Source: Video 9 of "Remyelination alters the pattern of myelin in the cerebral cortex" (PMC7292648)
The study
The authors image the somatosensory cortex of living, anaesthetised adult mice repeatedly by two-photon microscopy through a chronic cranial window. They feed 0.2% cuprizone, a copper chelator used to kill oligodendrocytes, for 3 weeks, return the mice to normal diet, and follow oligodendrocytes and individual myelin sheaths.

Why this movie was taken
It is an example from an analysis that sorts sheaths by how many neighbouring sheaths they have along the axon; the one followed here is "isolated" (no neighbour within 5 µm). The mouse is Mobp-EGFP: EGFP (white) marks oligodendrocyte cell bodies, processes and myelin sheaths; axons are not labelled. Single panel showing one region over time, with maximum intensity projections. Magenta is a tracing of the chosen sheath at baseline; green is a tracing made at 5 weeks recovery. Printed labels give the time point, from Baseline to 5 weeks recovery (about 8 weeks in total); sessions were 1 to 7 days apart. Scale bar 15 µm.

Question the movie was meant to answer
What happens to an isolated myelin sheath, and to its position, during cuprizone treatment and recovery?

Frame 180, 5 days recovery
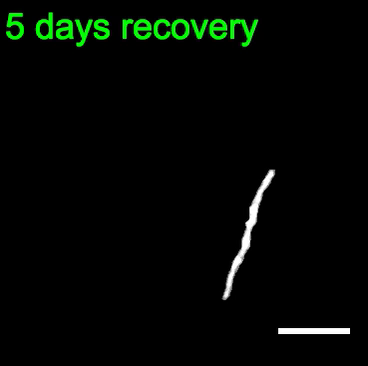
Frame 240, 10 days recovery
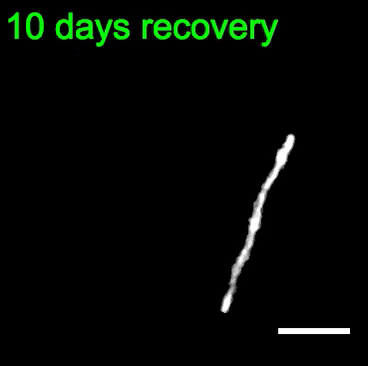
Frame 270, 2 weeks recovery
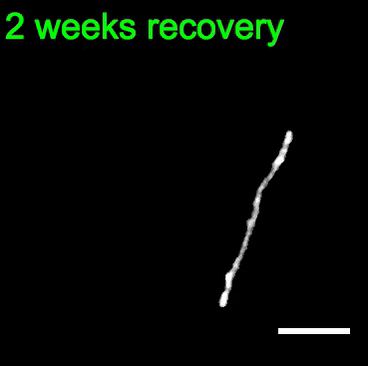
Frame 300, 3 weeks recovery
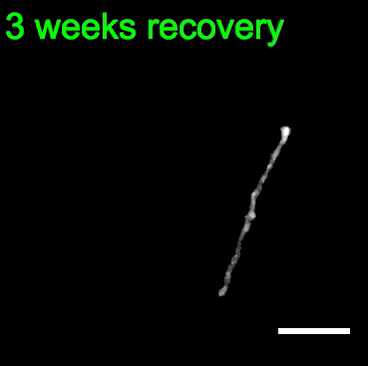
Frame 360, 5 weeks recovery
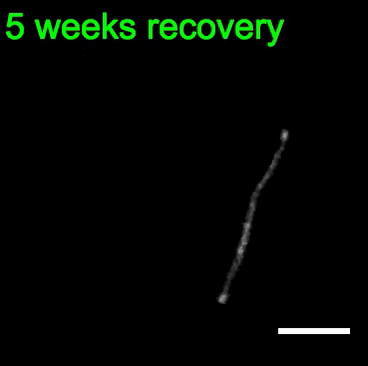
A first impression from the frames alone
The new sheath appears to grow outward from a fixed contact point, so the off-centre contact could explain why it underfills the lower end. Seen: a very thin branch arcs from the new oligodendrocyte's branching hub and meets the sheath about 20 µm below its upper tip. The thickest part of the 29 µm sheath at day 5, and the small bump from 2 to 4 weeks, lie at nearly the same place, close to the middle of the day-5 sheath. The final arms on either side are not very unequal (roughly 19-21 and 16-18 µm), whereas the same point divides the old territory unequally, leaving more of it on the lower side. Inference: the cell may contact the axon at one point, extend both arms to a similar limit and stop. The lower shortfall (about 9-12 µm, against 3-5 µm above) would then follow from where the process landed, without a lost axonal boundary cue. The notes considered axonal cues and a total length limit, but not contact geometry.

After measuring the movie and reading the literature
New myelin sheath lengthens mostly at one end
In the one sheath followed, a thin oligodendrocyte branch meets the replacement sheath near its middle, but from day 5 most lengthening is at one end, so the idea that two arms grow to a shared limit and leave the old territory underfilled is not supported.

The key test, whether the contact point stays fixed, cannot be run here: the branch is visible in only one of seven recovery sessions, and only one sheath is followed.

The movie shows one isolated cortical myelin sheath lost during cuprizone and replaced by a shorter one. The first reader proposed that the replacement grew outward in both directions from the place where the oligodendrocyte's process touches the axon, that both arms stopped at a similar limit, and that an off-centre contact left the lower end of the old territory bare.

The contact is probably real. At 5 weeks a faint branch ends at the sheath near y=222. A small bright swelling lies near that place in five of five sessions from day 10, only moderately more often than chance would give. The day-5 thick region is not a usable mark: the sheath is saturated and its peaks lie either side of the junction.

The lengthening from day 5 was mostly one-sided. The upper end moved 40 pixels, the lower 4. Equal growth would require an 18-pixel shift of the day-5 frame, while drift measured in the same field was 3-8 pixels up to day 5. Allowing for 8, at least about 70% of growth was at the upper end. Growth before day 5 was not seen. In fairness to the first reader, the arms inferred at day 10 are equal (20.4 and 19.9 µm), and an arm that reached its limit early would also look one-sided.

Stronger evidence against a common limit comes from elsewhere. A novel sheath in the same field, perhaps from the same cell, reached at least 62 µm, so one of its arms exceeds 31 µm. In Figure 3-figure supplement 1K, contacts occur from centre to tip (by eye); similar arms should cluster near the centre.

The paper already contains the general biology. Panel A of that supplement follows a sheath with a fixed contact, one end extending far while the other extends slightly and retracts. The authors call contact position random and the likely point of initiation. Figures 3, 5, 6 and 7 add nothing on contact position.

One narrow idea remains untested: whether contact offset predicts which old end stays bare. Here the contact divides the old territory about 25:31, covering roughly 6 of the 10 µm difference in shortfall, but with one sheath this is nearly circular. A remaining boundary cue at the upper end fits equally well. Inexact refilling of isolated internodes is also known from single-cell ablation.

Verdict: a plausible contact and already described sheath maturation; the equal-arm explanation is not supported.

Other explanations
These concern different questions, so their probabilities are not meant to sum to one.
1. Both arms grow to a similar limit, so contact offset sets the underfill (about 7%). For: arms equal at 10 d (20.4/19.9 µm); a 25:31 split of the old territory accounts arithmetically for about 6 of the roughly 10 µm shortfall difference. One-sided growth alone does not refute it, as the lower arm could have reached the limit first. Against: contact positions in the paper spread from centre to tips with no obvious central clustering (Fig 3-figure supplement 1K, by eye); mean remyelinating sheath length is about 72 µm by eye (Fig 3G) against 39 µm here; a novel sheath in the same field reached at least 62 µm, so one arm is at least 31 µm wherever its contact lies (that it belongs to the same cell is inference). The arithmetic is nearly circular, since arms plus contact always give the ends.
2. Old axonal cue at the upper end only: that end stops 3-4 µm short of its old site, the lower 13 µm. Not excluded (about 20%); axons and nodal markers are not labelled.
3. The branch passes at another depth and does not join (about 15%). Against: it stops at the sheath and is not seen beyond it; the paper's 'replaced' class requires a process connection. For: a projection only.
4. Drift, masking, saturation or focus explains the one-sidedness (under 5%). An 18 px shift would be needed; 3-8 px measured.

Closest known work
Nearest: PMC7292648 (source, opened): same fixed contact, independent end dynamics and a population plot of contact position. Left as new: only the untested link between contact position and which old end stays bare.
PMC7525521 (opened): single-cell ablation in mouse cortex; 29.6% of nodes at original site in restored isolated internodes, 27.5% of isolated sheaths restored. Same inexact refilling; passages read do not analyse contact point.
PMC13676743 (opened): EM of early myelinating cells; passages read do not analyse process position along the sheath.
PMC6912162 (opened, search terms gave no match): sheath growth and targeting in zebrafish.
PMC4580335 (not opened; listing only): sheath length as an intrinsic oligodendrocyte property; bears on a length limit, not on equal arms.

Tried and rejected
Day-5 thickening as a landmark: rejected, peaks miss the junction and the image is saturated. Registration by centreline shape: y poorly constrained along a nearly straight sheath; Video 8's near-horizontal sheath used instead for baseline to 5 d. Automatic Video 8 day-5 segmentation failed (7.3 µm fragment where two sheaths cross); only 1 week onward used. Video 8 as an independent repeat of the branch: rejected, same pixels. Video 10: new sheath spans the field.

